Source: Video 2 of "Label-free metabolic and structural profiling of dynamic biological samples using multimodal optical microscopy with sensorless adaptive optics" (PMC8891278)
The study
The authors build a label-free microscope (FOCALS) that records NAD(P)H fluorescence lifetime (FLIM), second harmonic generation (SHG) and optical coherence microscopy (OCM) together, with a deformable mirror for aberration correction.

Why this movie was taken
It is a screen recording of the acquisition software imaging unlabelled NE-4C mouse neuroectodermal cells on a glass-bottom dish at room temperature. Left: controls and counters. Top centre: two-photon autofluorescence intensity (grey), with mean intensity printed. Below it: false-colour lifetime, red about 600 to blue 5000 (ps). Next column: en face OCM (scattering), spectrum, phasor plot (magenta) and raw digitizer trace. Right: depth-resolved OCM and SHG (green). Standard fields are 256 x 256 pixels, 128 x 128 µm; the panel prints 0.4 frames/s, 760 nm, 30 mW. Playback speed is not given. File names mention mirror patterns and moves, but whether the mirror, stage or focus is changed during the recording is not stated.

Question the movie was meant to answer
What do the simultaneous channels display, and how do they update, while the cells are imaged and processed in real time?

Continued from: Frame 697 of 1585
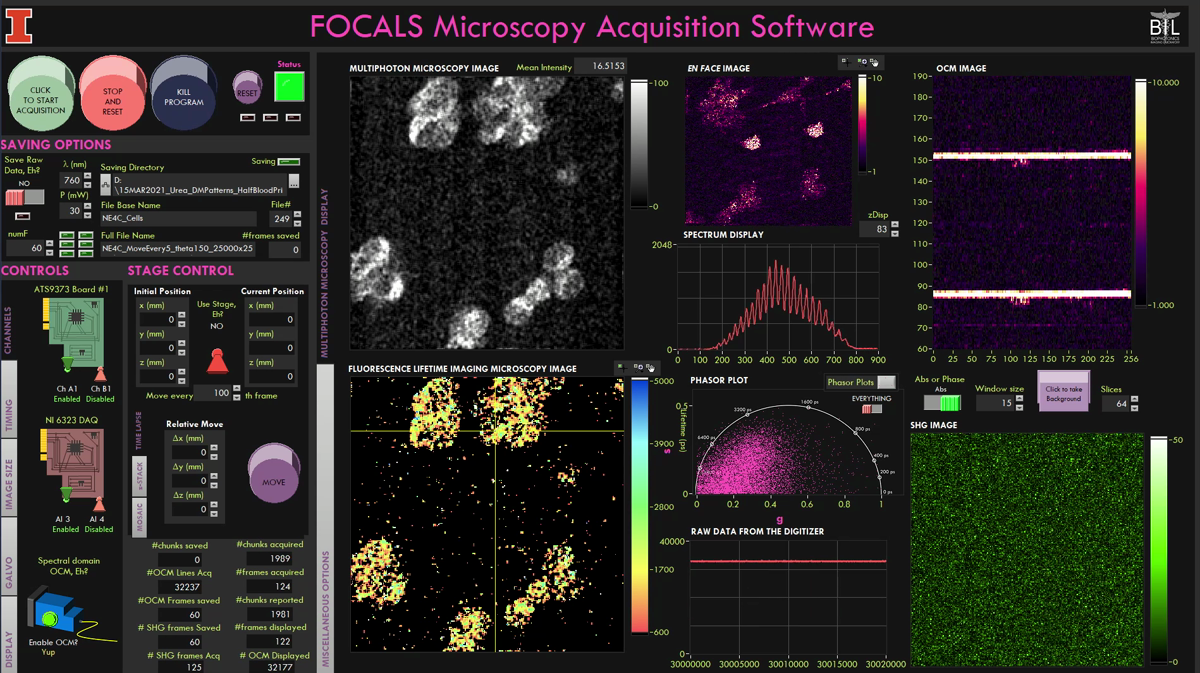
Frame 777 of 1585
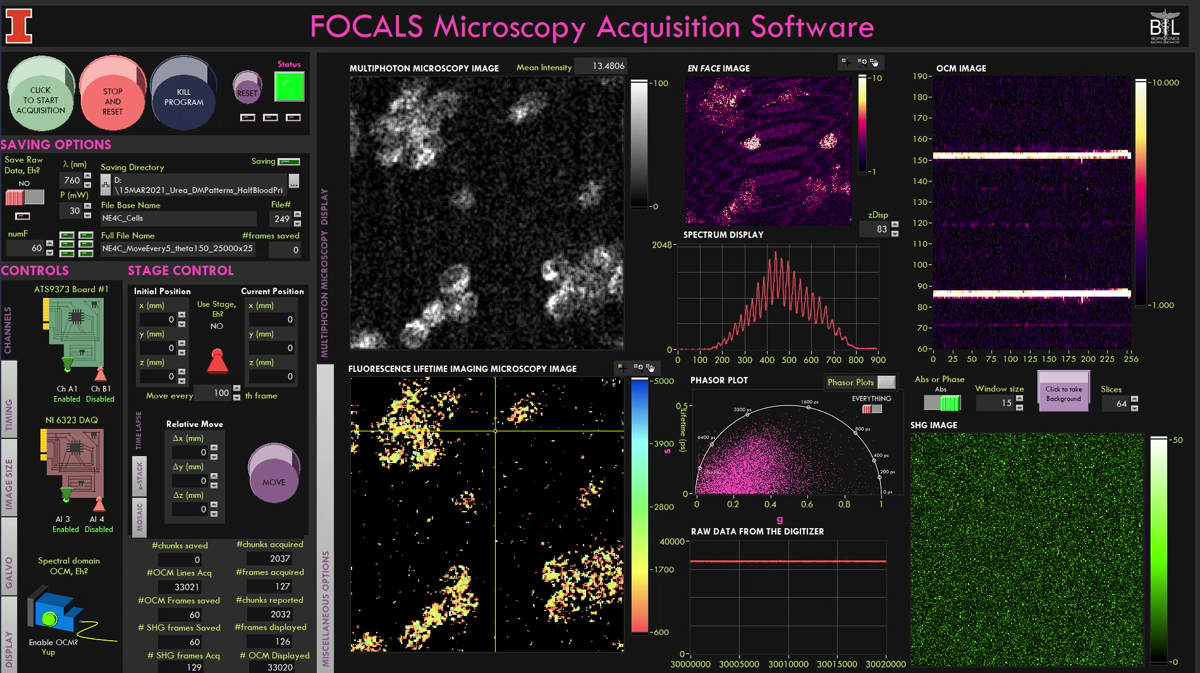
A second lateral sample shift carries the same NE-4C cells about 50 µm across the field, and they move as one. The chain, one of the two large masses and the small dim body keep their spacing, contacts and shapes while jumping together within one display update. Crawling cells would not move in such lockstep or so fast. Autofluorescence therefore confirms the displacement that en face OCM showed first.

The large mass is now seen more fully, and the shift brings in another mass at the opposite margin, a second small body and a single elongated cell. In en face OCM this cell tapers into a thin process roughly 20 µm long, while its NAD(P)H signal is confined mainly to the body, as expected if organelles gather there. Both small bodies scatter strongly but contain little NAD(P)H signal, which fits condensed, dying cells or debris, though neither reading is tested here.

Mean autofluorescence falls from 16.52 to 13.48 over three acquired frames (about 7.5 s), but the final value samples partly different cells. Lifetimes stay mixed and the phasor cloud overlaps its earlier position, giving no sign of altered NAD(P)H binding. Depth-resolved OCM lines hold, so the faint en face fringes need only a small depth or tilt change.

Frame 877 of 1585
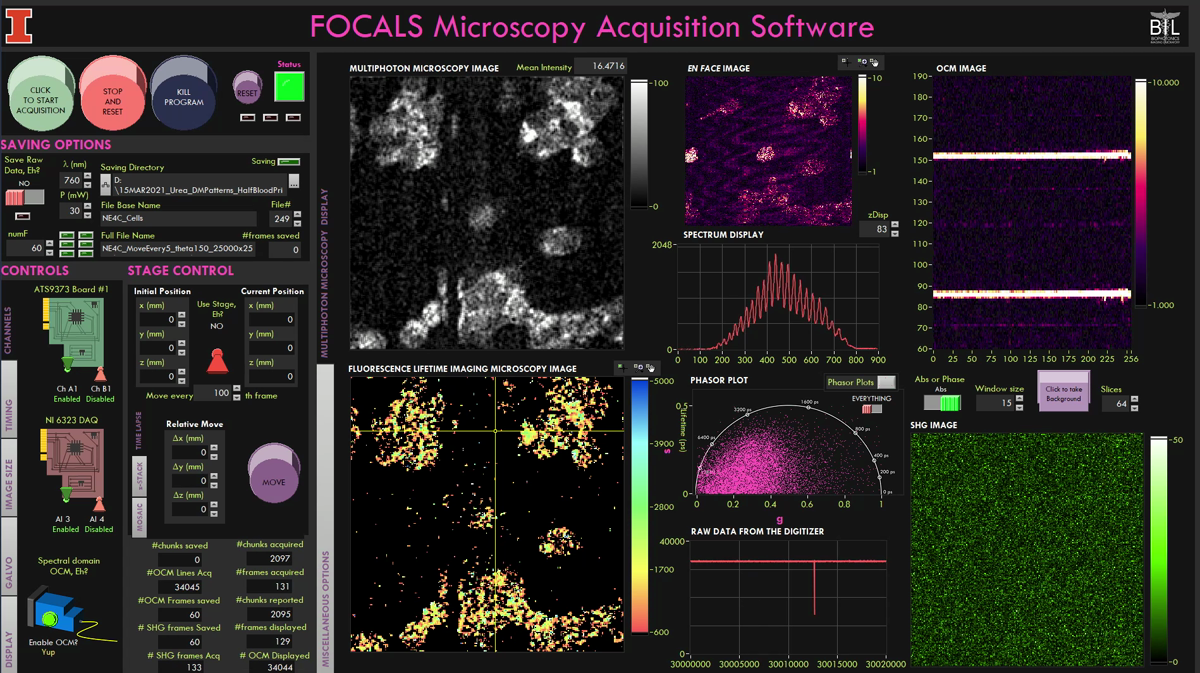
A third lateral sample shift is probably replacing this field, and the NE-4C cells themselves still show no sign of crawling. For most of the interval they hold position, and chain cells show clearer NAD(P)H-rich rims around dim centres, probably nuclei. En face OCM then shows both strongly scattering small bodies and the elongated cell displaced together by nearly 50 µm. Autofluorescence follows later, carrying the right-hand small body and the most recently arrived large mass by a similar distance.

The NAD(P)H view is probably a composite: the left part keeps the other, longer-seen mass and a cut-off chain, while narrow strips mark where the scan was interrupted. The contact between chain and displaced mass is therefore not a real cell junction. The displaced body still scatters strongly with little NAD(P)H signal, so that pairing belongs to it, though it does not establish death.

Mean autofluorescence rises from 13.48 to about 14.5 before the switch, then 16.47 with different cells. Lifetimes stay mixed and the denser phasor cloud overlaps its earlier position, giving no evidence of altered NAD(P)H binding.

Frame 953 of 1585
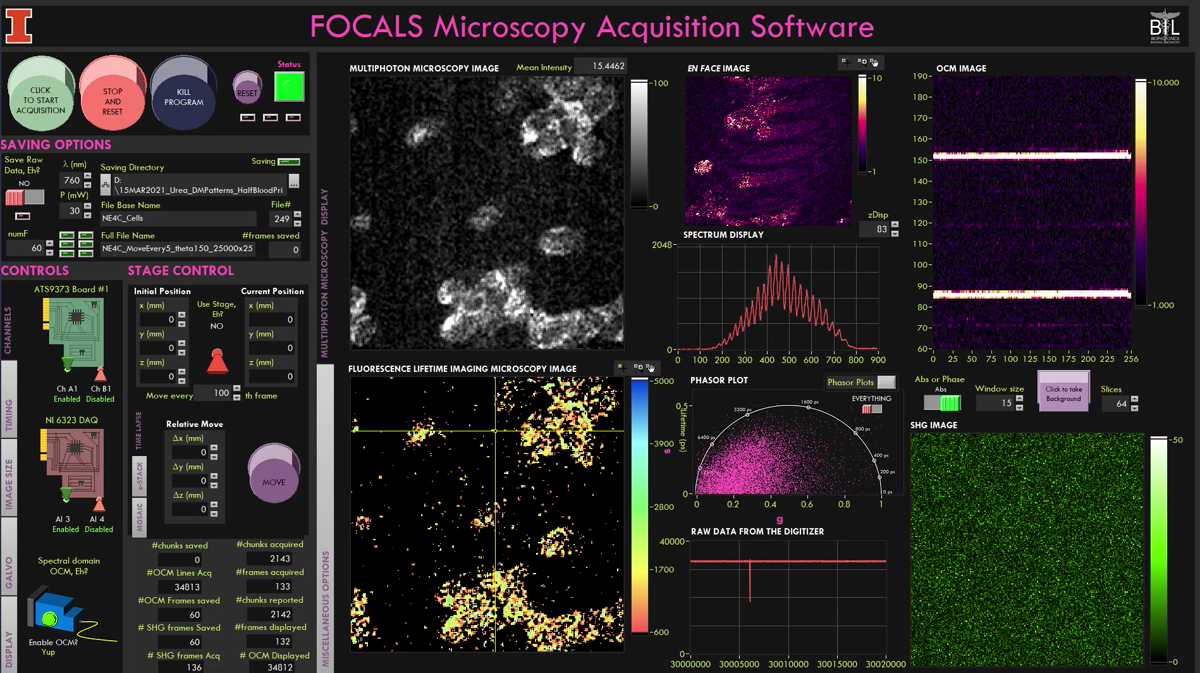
The NE-4C cells now appear as one real field, confirming that the earlier view was a composite. In a single autofluorescence update the left-hand mass and cut-off chain vanish, the lower cluster gains its own lobed border, and the elongated, NAD(P)H-bright cell seen before the shift reappears about 50 µm from its old place. En face OCM still shows it tapering into a thin process, so it is one spindle-shaped cell carried along, not a newly rounded one. The cells then hold their positions and contacts, with no visible crawling or detachment.

NAD(P)H-rich rims around dim centres, probably nuclei, become clearer in the oval cell and both clusters. A slightly different section or a less noisy display could sharpen them; the depth-resolved OCM lines barely move. Mean autofluorescence ends at 15.45, down from 16.47, but the start mixed two fields, so this is not evidence of bleaching or NAD(P)H loss. Lifetimes stay mixed and the phasor cloud overlaps its earlier position.

Late on, en face OCM catches a strongly scattering body cut into pieces, then whole in a new place among rearranged profiles. This is probably a fourth lateral sample shift, which autofluorescence has not yet shown.

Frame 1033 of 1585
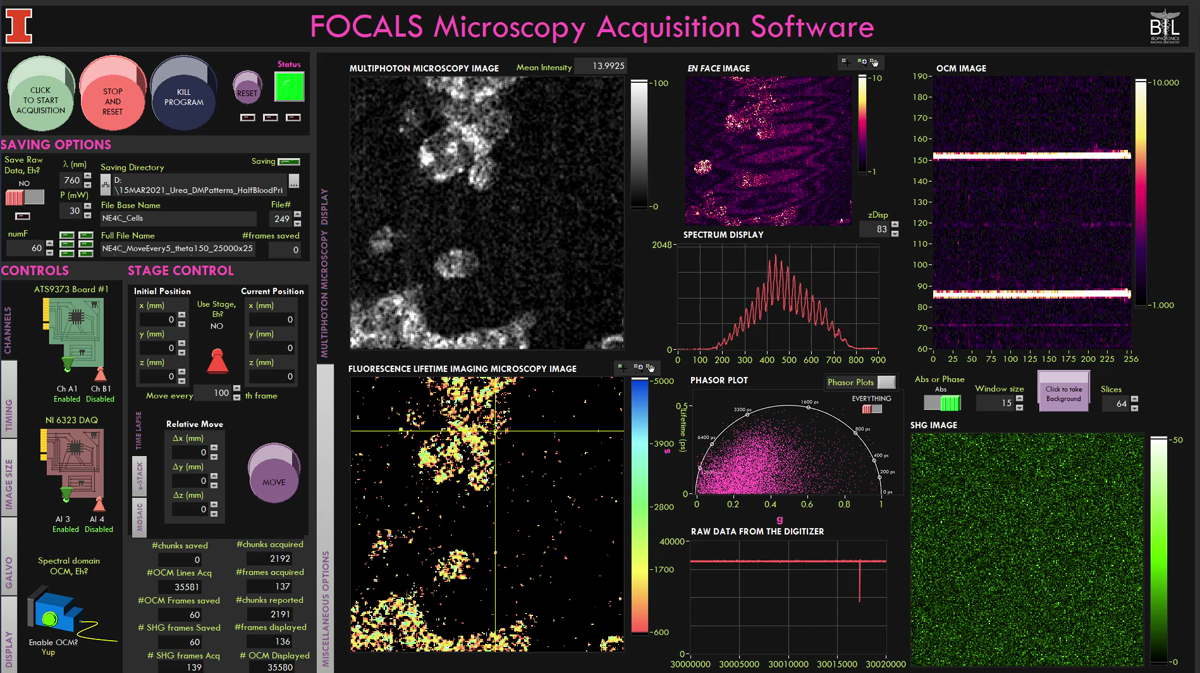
The NE-4C cells are again carried together by a lateral sample shift, while their own arrangement stays intact. The oval cell, upper cluster and lower cluster keep their spacing and lobed outlines as they jump about 49 µm across the field and 11 µm along it, in one autofluorescence update. Temporary strips from the interrupted scan then clear. This confirms the fourth shift that en face OCM showed first, and those scattering profiles now hold still.

A small body beside the oval cell now coincides with the strong scatterer in en face OCM but has only dim NAD(P)H signal, so this contrast travels with it. It still fits a condensed, dying cell or debris without proving either. In the upper cluster, cytoplasm clearly rings dim centres, probably nuclei.

Mean autofluorescence falls from 15.45 to 13.99, probably because mostly cell-free glass has entered view. Lifetimes stay mixed, the phasor cloud overlaps its earlier position and the depth-resolved OCM lines hold, giving no sign of altered NAD(P)H binding or a large focus change.

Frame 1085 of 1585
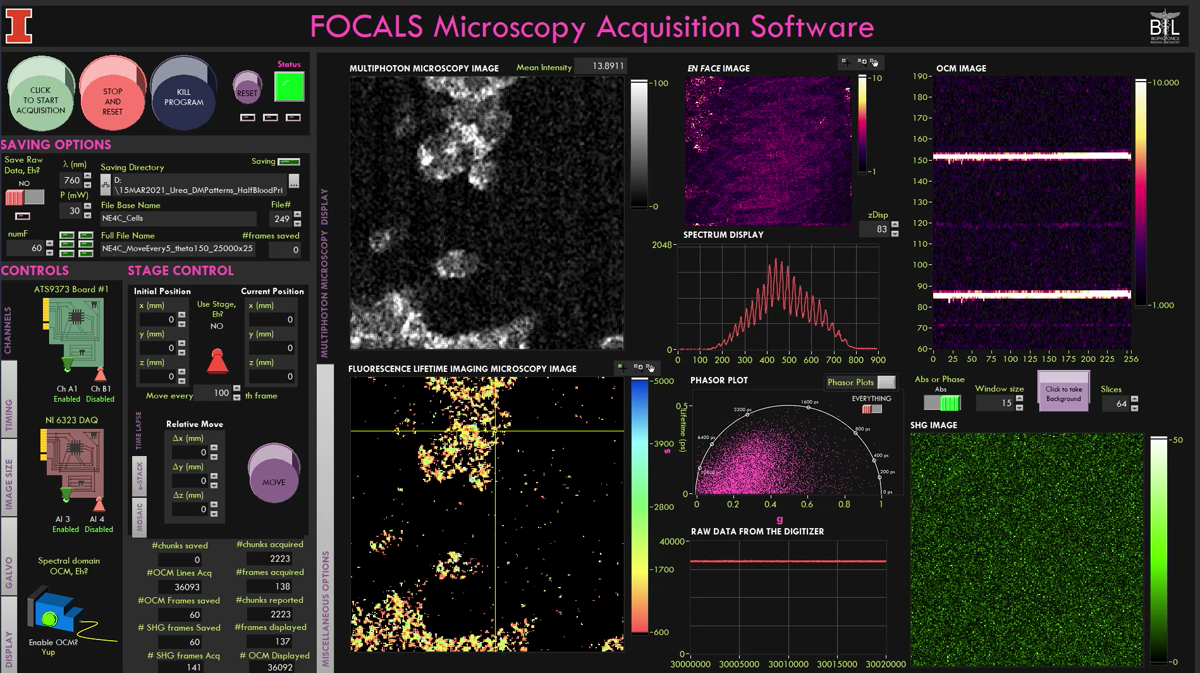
The NE-4C cells hold still and keep their NAD(P)H pattern, while a fifth lateral sample shift is probably carrying them toward one edge of the view. In autofluorescence, which gains one new acquired frame (about 2.5 s), the upper cluster, oval cell and lower cluster keep their outlines and spacing. Mean intensity barely moves (13.99 to 13.89), lifetimes stay mixed and the phasor cloud holds, so there is no sign of altered NAD(P)H binding or obvious bleaching.

En face OCM replaces its scattering profiles in a sweep across the field. The strongly scattering small body disappears, and only a few specks remain at the edge toward which earlier shifts carried the cells, probably the far margin of the upper cluster. The rest lacks cell-shaped scatter, so it is probably bare glass or medium with fringes and haze from the nearby reflection. Cells do not detach or die together this abruptly, and autofluorescence, which has lagged before, still shows them. Depth-resolved OCM lines hold, arguing against a large focus change.

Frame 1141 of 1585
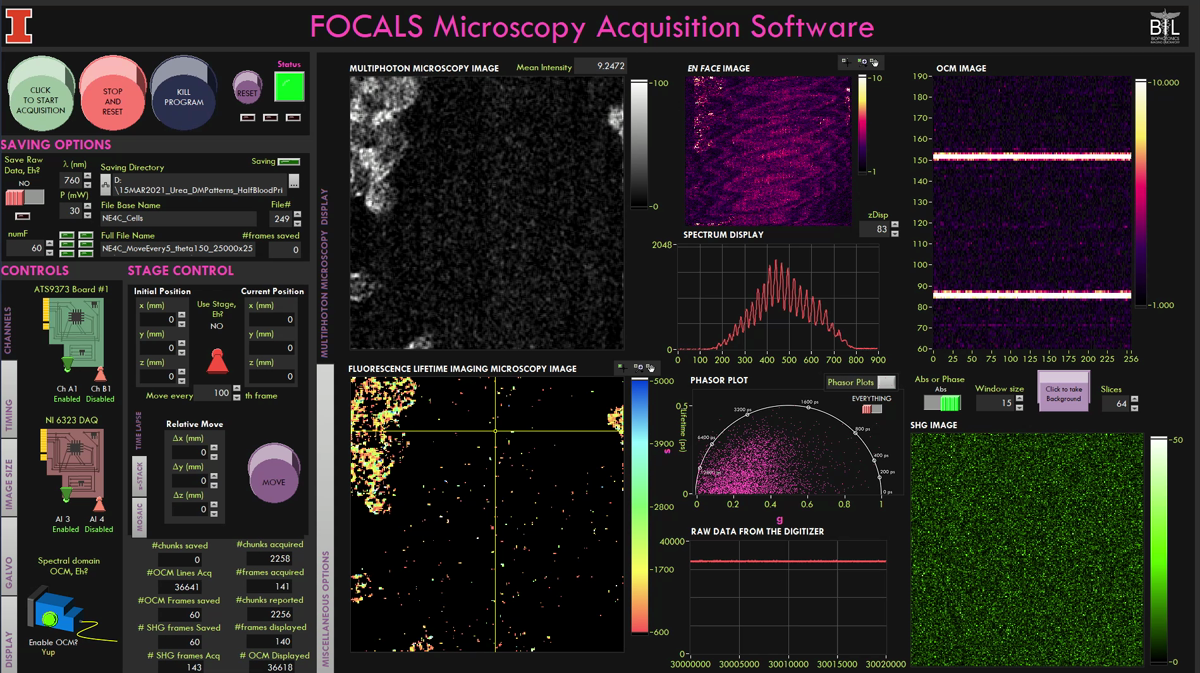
The NE-4C cells are carried together almost out of view, confirming the fifth lateral sample shift that en face OCM showed first. For two autofluorescence updates they hold their positions and contacts; then one update moves the upper cluster about 49 µm across and 11 µm along the field. Its small protruding cell keeps its place on the cluster, while a cut profile at the edge matches the displaced oval cell. A different cell enters at the opposite margin, with matching specks of scatter in en face OCM. Crawling or detachment would not preserve this arrangement.

Before the shift, mean autofluorescence dips from 13.89 to 12.19 and recovers to 13.57, so steady bleaching is not the cause; it then falls to 9.25 because mostly cell-free glass or medium is sampled. That area yields only scattered lifetime pixels, showing that detectable NAD(P)H signal is concentrated in cells. Their lifetimes remain mixed. The phasor cloud thins and weights toward the origin, as it did when cell signal was lost before, so this is not evidence of altered NAD(P)H binding.

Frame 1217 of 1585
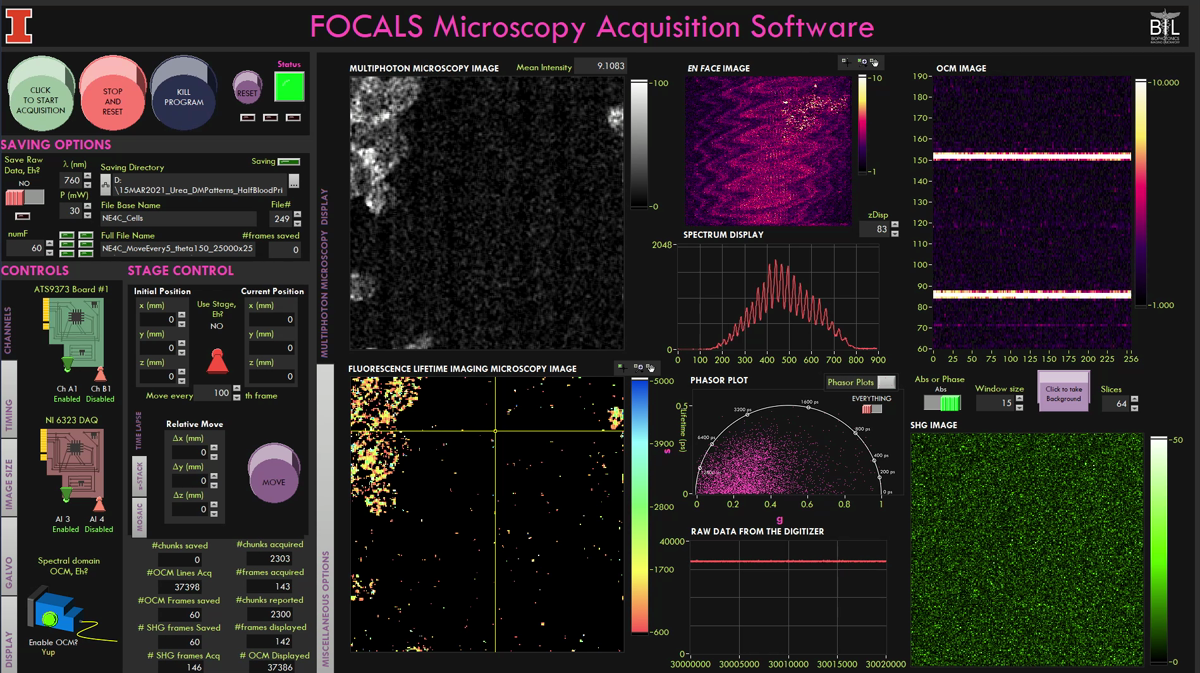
The NE-4C cells hold their positions and NAD(P)H pattern, while a sixth lateral sample shift is probably bringing the newly entered edge cell further into view. En face OCM changes early: the upper cluster's last specks vanish, and a speckled patch nearly 50 µm wide appears inward of where that cell's scatter first showed, then stays put. The patch is probably the rest of this cell, perhaps with neighbours, since granular organelles and membranes scatter like this. A cell could not crawl or spread that far so abruptly, and autofluorescence, which has lagged at each earlier shift, still shows the old arrangement after two acquired frames (about 5 s).

In that older view, mean intensity dips and returns to about its starting level (9.25 to 9.11), so there is no sustained NAD(P)H loss. Lifetimes remain mixed and the phasor cloud stays sparse, as expected with so little cytoplasm in view. Depth-resolved OCM lines hold, arguing against a large focus change.

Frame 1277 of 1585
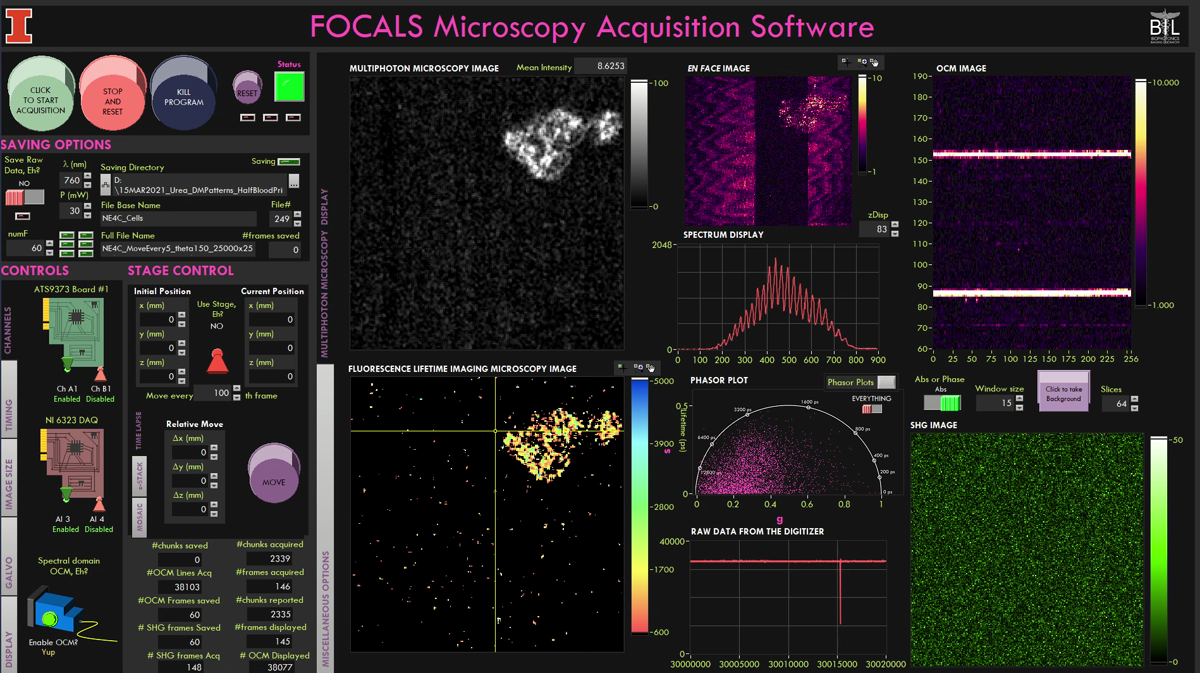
The hidden part of the edge cell turns out to be a small NE-4C colony, confirming the sixth lateral sample shift. In the first new autofluorescence update the old upper cluster is gone, and the sliver at the margin has become the side of a lobed mass about 38 µm wide, carried inward by nearly 50 µm. A narrow neck of NAD(P)H signal joins it to a smaller body cut by the field edge; this could be a cell contact or a process. Bright rims and granules surround several dim areas, probably nuclei, so the mass probably holds more than one cell.

The colony then keeps its outline and contacts, with no visible crawling. At the end, en face OCM loses its fringes in one strip while cell scatter there stays in place, and the depth-resolved OCM lines move about one pixel. A small focus shift in the earlier ascent direction has probably begun.

Mean intensity ends at 8.63, perhaps through that shift or mild bleaching. Lifetimes stay mixed and the phasor cloud stays sparse, giving no sign of altered NAD(P)H binding.

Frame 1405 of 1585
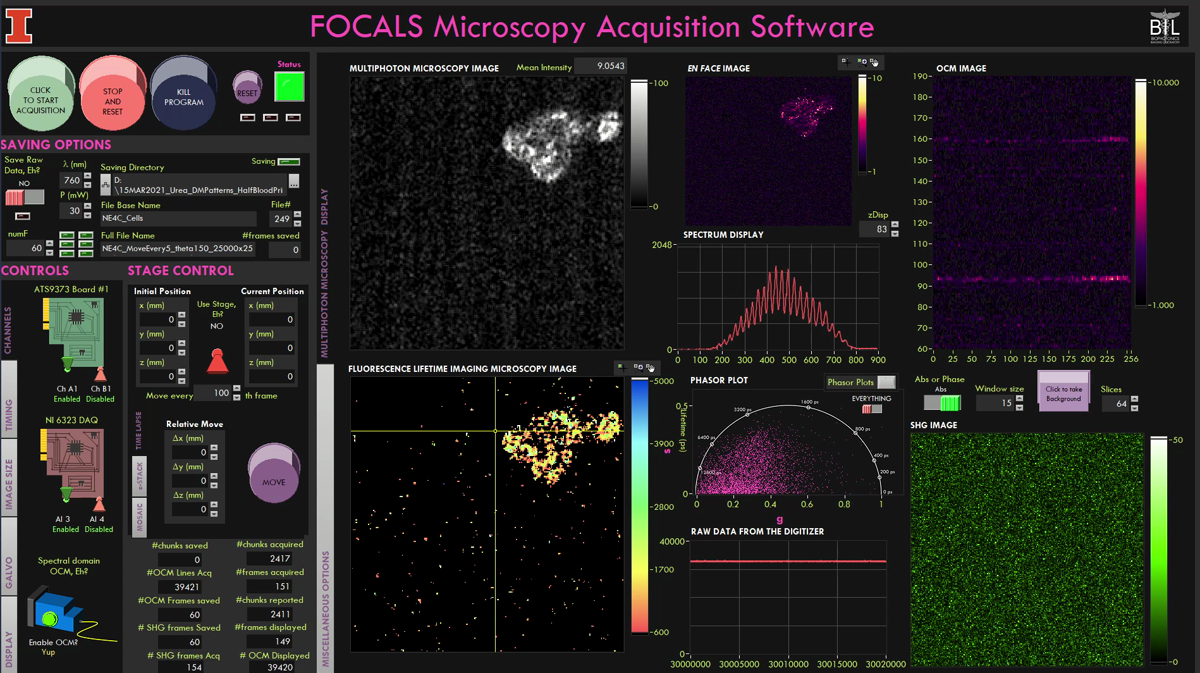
The NE-4C colony is probably being sectioned higher again, first slowly and then abruptly, while its cells stay where they are. The depth-resolved OCM lines creep by one or two pixels, then jump to about 93 and 160 and dim strongly, supporting the focus shift suspected last time. En face fringes clear early, leaving organelle and membrane scatter that matches the NAD(P)H profile. After the jump, scatter from the neck and the smaller edge body is largely lost while the larger mass remains, so that mass probably stands taller.

Autofluorescence still shows both bodies, probably through display lag, and NAD(P)H-rich cytoplasm now forms more continuous rims around dim centres, probably nuclei. Over five acquired frames (about 12.5 s), mean intensity dips from 8.63 to about 7.3 and recovers to 9.05. That recovery weakens mild bleaching as an explanation for the earlier decline; changing depth or background is likelier. Lifetimes stay mixed and the sparse phasor cloud overlaps its earlier position, giving no sign of altered NAD(P)H binding.

